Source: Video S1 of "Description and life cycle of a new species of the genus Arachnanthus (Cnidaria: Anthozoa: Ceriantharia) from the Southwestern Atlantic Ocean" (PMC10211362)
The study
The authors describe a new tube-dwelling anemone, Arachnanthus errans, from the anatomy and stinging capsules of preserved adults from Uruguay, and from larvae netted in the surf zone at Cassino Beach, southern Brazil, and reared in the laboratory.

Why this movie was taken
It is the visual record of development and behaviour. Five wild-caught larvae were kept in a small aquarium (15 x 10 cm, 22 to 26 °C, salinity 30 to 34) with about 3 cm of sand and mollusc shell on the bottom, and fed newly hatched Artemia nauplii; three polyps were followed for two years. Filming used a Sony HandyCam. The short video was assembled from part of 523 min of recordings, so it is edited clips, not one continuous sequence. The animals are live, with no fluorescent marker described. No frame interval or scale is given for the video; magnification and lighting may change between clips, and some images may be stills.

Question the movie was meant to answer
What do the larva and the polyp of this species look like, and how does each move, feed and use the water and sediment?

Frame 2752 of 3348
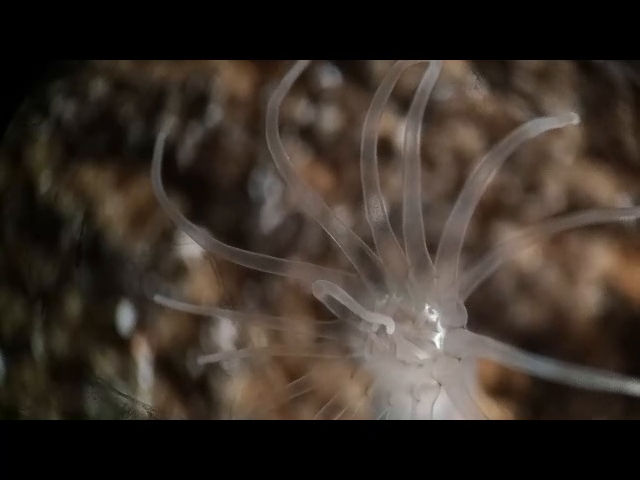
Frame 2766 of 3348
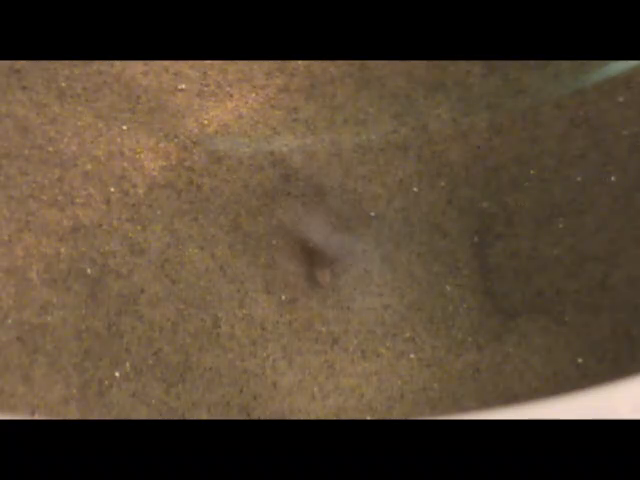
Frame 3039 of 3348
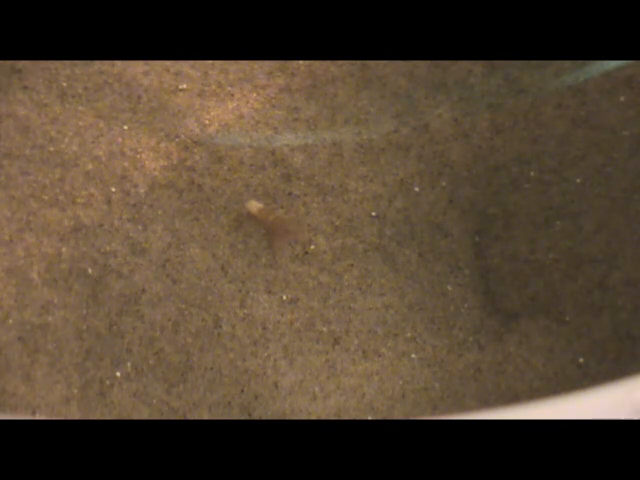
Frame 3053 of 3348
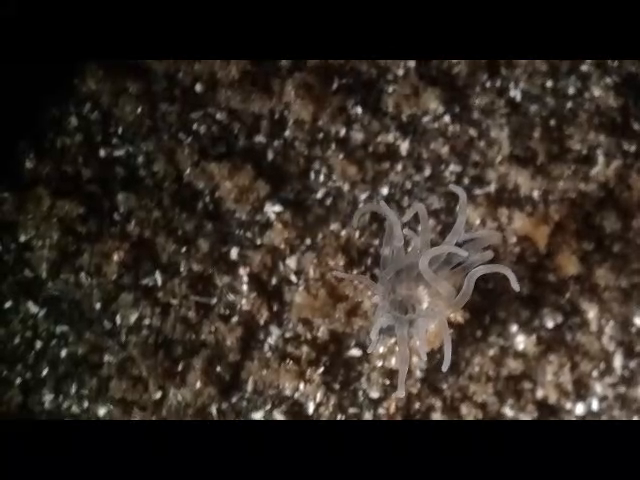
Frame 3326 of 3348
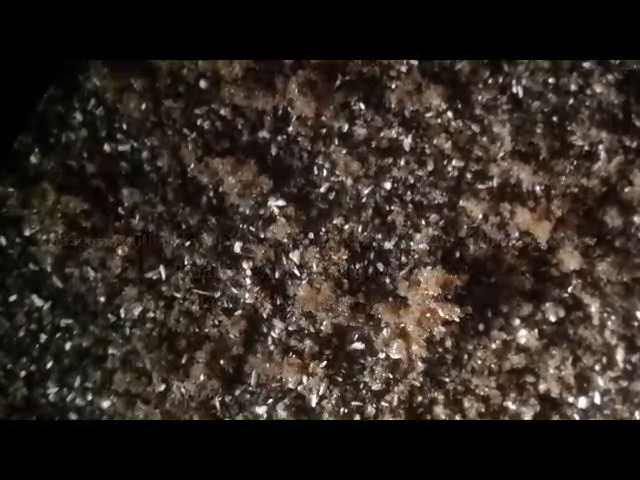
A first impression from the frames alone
The wandering polyp travels with its blunt pale end leading and a diffuse, probably tentacular, end trailing, as the late larva does. Seen: the pale end leads through a loop and a straight run while sand marks stay fixed, and the trailing part flares. The late larva also shifts aboral end first with its tentacles behind, whereas the young larva's paddling stroke goes mouth first. No squeezing wave is resolved in the polyp. Inference: the polyp may reuse a settlement-stage locomotor programme, driven by cilia or by unresolved wall movements, which would reverse the direction of travel between early swimming and later searching. The mouth is not resolved, so the polarity is the weak point.

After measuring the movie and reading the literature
Wandering tube anemone polyp travels blunt end first
In one filmed scene, one young tube anemone out of its tube travels over the sand with its blunt pale end in front and a flared end behind; the front is probably the tail, as the authors already report for crawling larvae, but the mouth cannot be seen.

What could not be tested comes first. The mouth of the wandering polyp is never resolved, its motor is not visible, playback speed is unknown, and no individual is followed from larva to polyp. Everything about the polyp comes from one animal in one edited scene, and there is no other movie.

Arachnanthus errans is named for polyps that leave their tubes and wander. The first reader proposed that the polyp wanders tail first like the settling larva, perhaps re-using a larval programme.

The blunt pale end does lead. The sand is fixed to about 1 px. Two corrected trackers, one on brightness and one on colour, give pale end first in 16 of 16 moving samples of the straight run, and in 9 of 14 or 13 of 14 of the curved passage; none is clearly backward. Samples are consecutive, so this is one run, not 16 events. Before frame 2845 the animal mostly pivots (4 of 7, or 6 of 6), and a first, contaminated tracker gave only 4 of 10 there. Position and heading then jump between samples; a small background change suggests a cut.

That the front is the tail is an inference, about 80%. The trailing end is sometimes wide and two-lobed, as a crown would be, but at other times narrow. Adults are darkest at the oral margin (Fig 1) and the crawling polyp of Fig 6E has one smooth tapering end. Against this, tentacles of these reared polyps look whitish in close-up, so the brown trailing part is not fully explained.

The larval comparison is thin. One late larva moved an internal landmark 88 px aborally, 58 px after subtracting blurred debris that moved the same way. One early larva moved mouth first during one tentacle stroke while a free fibre stayed still. Its later apparent return, aboral side first, is shared by a nauplius and is probably field or water movement.

The paper prints the larval half: the column tip was usually anterior in crawling larvae, though they could go backwards, and they seemed to be searching. It likens adult crawling to crawling planulae. It does not, in the passages read, say which end of the polyp leads. Planulae generally travel aboral end forward, so the result is expected.

Verdict: a small, plausible addition about one polyp. A retained larval programme and a developmental reversal of direction are untested.

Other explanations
1. The leading pale end is a closed oral end (about 15%). For: mouth unresolved; colour argument is imperfect. Against: trailing end at times flared and two-lobed; pale column in adults.

2. Passive drift (about 3%). Against: one end stays in front through a turn while the sand is fixed. No usable water tracer: specks could not be linked.

3. Tentacle-driven gliding or swimming (about 15% as motor). For: peak speed 21 px per 6 frames; crown width changes. Against: no stroke cycle established; playback speed unknown.

4. Aboral-first is simply the default of worm-shaped or burrowing anthozoans, not a kept larval programme (about 60%, compatible with the observation). For: planulae travel aboral end in front and this polyp burrows.

5. The late-larva shift is stretch, flow or field movement (about 30%). For: blurred debris moves 38 px the same way. Against: 58 px remain after subtracting it.

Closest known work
- Nearest: PMC10211362 (opened; the source). Same: species, crawling polyp, larvae crawling column tip first, comparison with planulae. Left as new: the leading end of one wandering polyp.
- PMC12225738 (opened, passages): the aboral end is the front of swimming cnidarian planulae and is likely to mediate settlement. Differs: larvae only.
- PMC9481011 (opened, passages): burrowing anemones with rounded aboral ends. Differs: no travel direction in the passages read.
- PMC6224364, PMC10264993 (search results only, not opened): worm-shaped or burrowing anemones.
- Searches 17-19, 24-26, 30 and 33 showed no title or opening giving the leading end of a wandering ceriantharian. Older, non-open literature could not be searched.

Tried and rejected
- First polyp tracker contaminated by places where the animal lingered; replaced in a check and repeated on colour in a check. Its less favourable counts are reported.
- Specks as flow tracers or a test of playback speed: counts jump from 1 to 20, 24% linked within 12 px at lag 1. Undecided.
- Crown width as a stroke signal: no period established.
- My earlier statement that the early larva moved from x=374 to 133 used a dark mask with the body and tentacles merged. Replaced by the gut mass against a free fibre.
- Early larva after frame 253: the marks that stay still are probably dirt in the optics, and free objects move with the larva, so its apparent aboral-first return is not counted as swimming.
- Final burial clip: tentacles disappear last. It may be retreat into a tube, so not counted.

